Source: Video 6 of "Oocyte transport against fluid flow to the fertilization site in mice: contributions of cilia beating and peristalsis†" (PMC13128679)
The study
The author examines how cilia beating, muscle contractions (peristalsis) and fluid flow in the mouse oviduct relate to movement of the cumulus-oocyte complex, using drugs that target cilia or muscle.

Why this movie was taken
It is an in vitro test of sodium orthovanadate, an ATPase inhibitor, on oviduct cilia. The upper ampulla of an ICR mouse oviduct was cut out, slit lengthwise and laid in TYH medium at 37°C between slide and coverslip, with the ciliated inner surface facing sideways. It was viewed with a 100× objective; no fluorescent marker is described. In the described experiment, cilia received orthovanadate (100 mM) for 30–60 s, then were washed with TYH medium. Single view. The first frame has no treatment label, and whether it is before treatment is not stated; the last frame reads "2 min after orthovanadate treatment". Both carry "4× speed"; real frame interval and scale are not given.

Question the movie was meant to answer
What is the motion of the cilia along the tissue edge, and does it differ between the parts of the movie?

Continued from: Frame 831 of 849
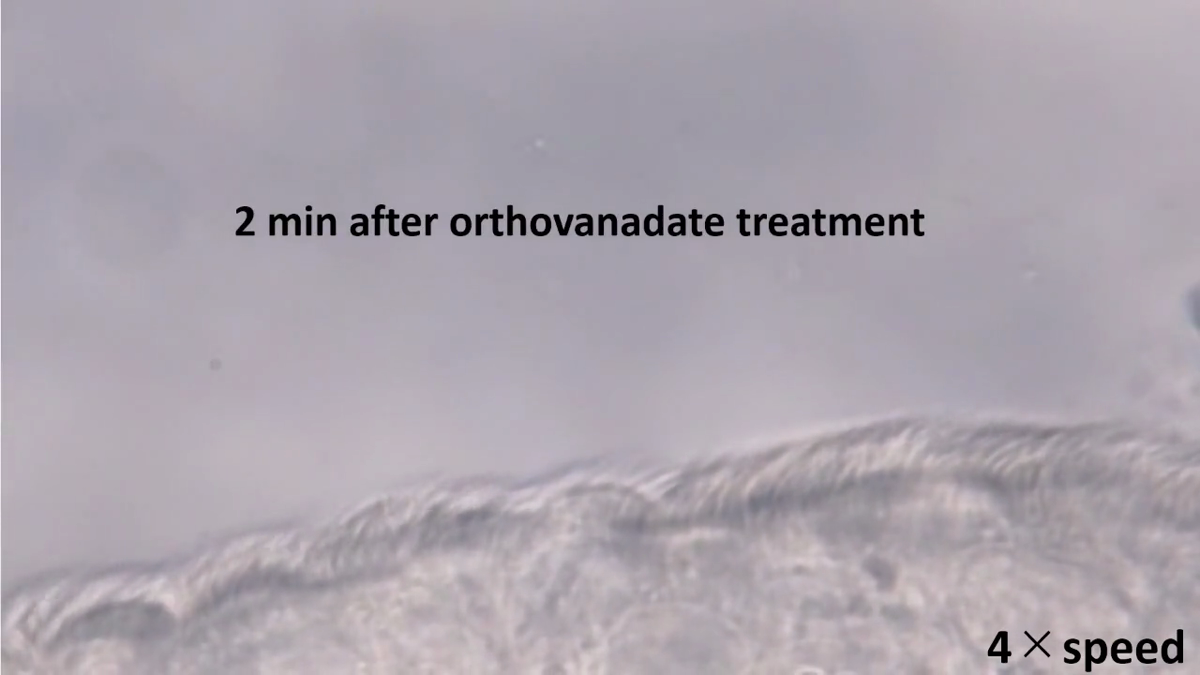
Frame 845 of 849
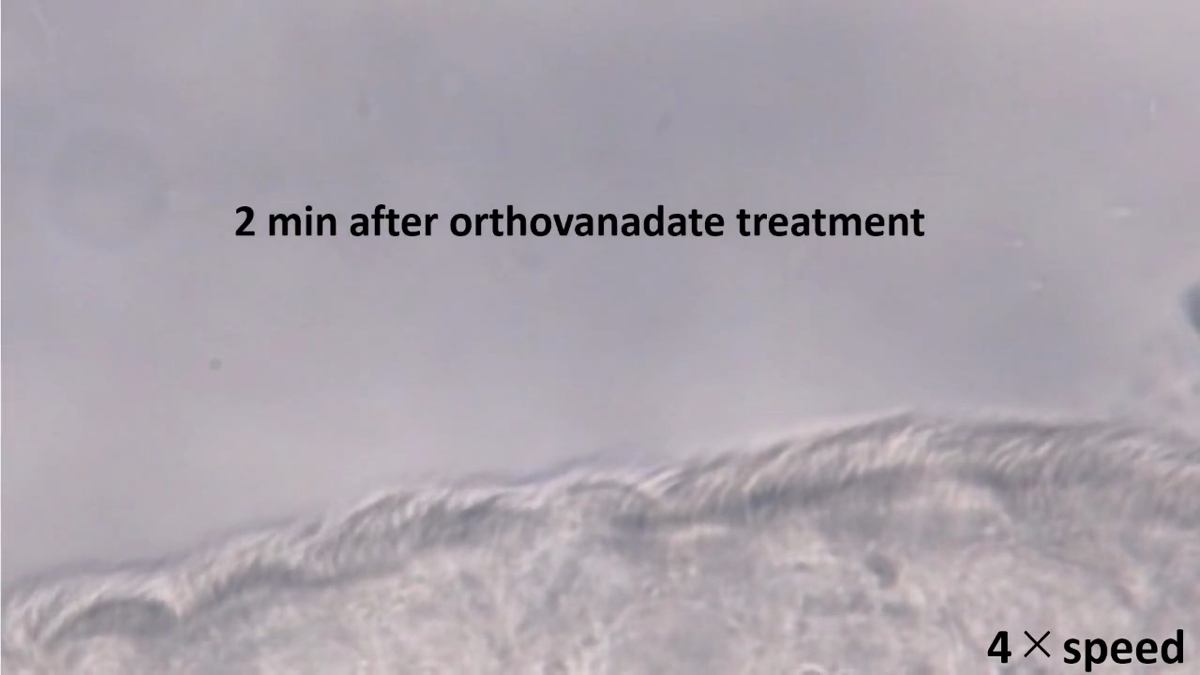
The cilia just below the middle and over the lowest cells still bend, so vanadate has not trapped every functional dynein. Below the middle, the lower edge of a tuft steepens, flattens into the neighbouring coat, rounds up, then steepens again beside a shallow gap, while the apical border beneath holds steady. A change that goes and comes back fits active bending better than passive sag. The cilia over the lowest dome also rearrange their streaks between samples.

The leaning shafts at the upper end, the slope and the coat beside the middle notch hardly change and are now close to the stillness of the tissue below them. Compared with the large mounds and sheets at one minute, the remaining motion in the lower cells is about half as strong. Uneven uptake, or different dynein sensitivity between cells, could explain why neighbouring patches differ.

The flow toward the lower end has died down: specks above the slope now stay nearly where they are from sample to sample. Bending in the lower cells is thus not producing a visible current there, though movement close to the ciliary tips could go undetected.

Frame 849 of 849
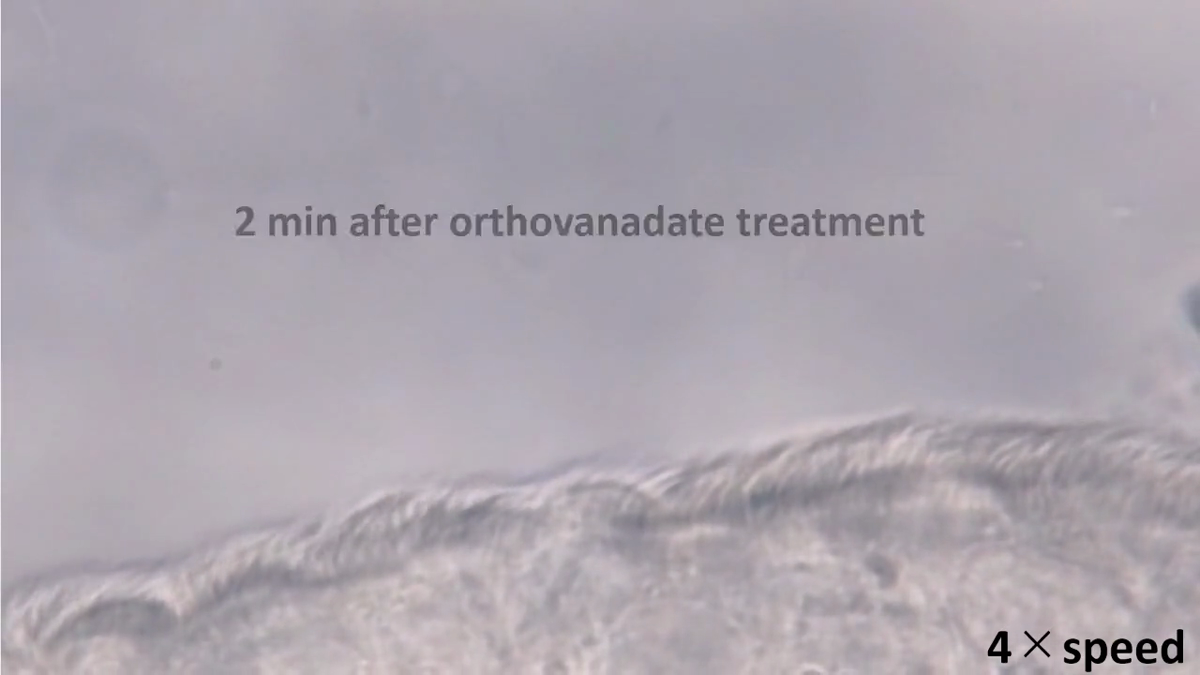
The cilia cannot be judged over this last stretch, because the movie ends on a held picture: the cilia, the apical border, the internal bodies and the specks in the medium are all fixed at once while only the label fades. The cilia below the middle and over the lowest cells were still bending in the last moving samples just before, so their stillness here is not an arrest.

Taken together, the cilia reshaped strongly along the whole epithelium in the opening part and when the one-minute label appeared. They then quietened patch by patch: first at the upper end, then beside the notch, then on the slope, while those below the middle and over the lowest cells weakened but never stopped in view. Progressive vanadate trapping of axonemal dynein best fits that course in an epithelium that stays intact. Without an untreated time course, a washout recovery or a measured beat frequency, general decline or inhibition of other ATPases cannot be excluded. Flow in the medium changed direction and then died down late on, but what drove it is not shown.

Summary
Multiciliated cells of the ampullary epithelium bend their cilia when axonemal dyneins hydrolyse ATP and slide neighbouring microtubule doublets; coordinated beating normally helps carry the cumulus-oocyte complex toward the uterus. Orthovanadate should trap dynein in an ADP-vanadate state and weaken this sliding.

In the opening part (frames 1–331, treatment label from frame 3), cilia repeatedly formed mounds, sheets and tufts above the apical border, best explained by active beating. They reshaped as strongly as the 1 min label appeared (frame 363) and until about frame 540. Bending then faded patch by patch: the upper end fell from about frame 541 and was nearly still by 705, the coat beside the middle notch followed, and the slope between them weakened from about 655 and was nearly still by 831. Cilia below the middle and over the lowest cells kept about half of their activity to the last moving frame (843); frames 845–849 are a held picture.

Particles in the medium ran toward the upper end up to about frame 640, toward the lower end between about 741 and 820, and then hardly moved. The epithelium stayed continuous, and its slow creep looked like drift or settling rather than contraction. Progressive dynein trapping fits best, but inhibition of other ATPases or general tissue decline could contribute.

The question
The movie answers this partly: the difference in motion is clear, its cause is not. Cilia along the whole tissue edge beat strongly early on and at 1 min (frames 3–540), with no measurable loss before about frame 540. By 2 min (frame 725) those at the upper end and beside the notch were nearly still, those on the slope about half as active, and those over the lower cells weakened but beating. At the end the slope had stopped too, but the lower cells had not, so the arrest is incomplete.

The change in the ciliary fringe between close samples, set against the tissue beneath it, carries the comparison. The 1 and 2 min labels follow the treatment label at equal spacings of 360 frames, which fits one continuous recording at about six frames per second of real time; on that reading the upper end begins to fail near 1.5 min. Such sampling is too slow for beat frequency, and stroke direction cannot be measured. No explicitly labelled untreated segment, vehicle control or recovery after washout is shown.

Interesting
1. Arrest is patchy and does not sweep along the tissue: the upper end stops first, then the notch, and the slope between them only later, while lower cells still beat (frames 541–843). Cells may differ in vanadate uptake or dynein sensitivity; in the intact mouse oviduct, neighbouring ciliary patches already beat at different frequencies [PMC4538602]. The order is clear, the cause a guess, and focus may add a little. Per-cell frequency maps at several doses, then permeabilised cilia given vanadate directly, would separate uptake from sensitivity.

2. The medium flows in the direction of ciliary lean while the cilia beat, then reverses after the 2 min label and dies down (frames 741–843). The early flow fits ciliary pumping; the reversal could be a return flow unmasked by its loss, or pressure and convection under the coverslip. The directions are clear, the drivers uncertain. Tracer beads in a sealed chamber, with and without vanadate, and with the tissue turned around, would tell.

3. Nearly arrested cilia share a lean toward the upper end (frames 705–843). Vanadate may stop axonemes near one stroke position, or the cilia may relax into a common curve. The lean is clear, its meaning uncertain. High-speed imaging through arrest, with basal-foot orientation by electron microscopy, could test it.

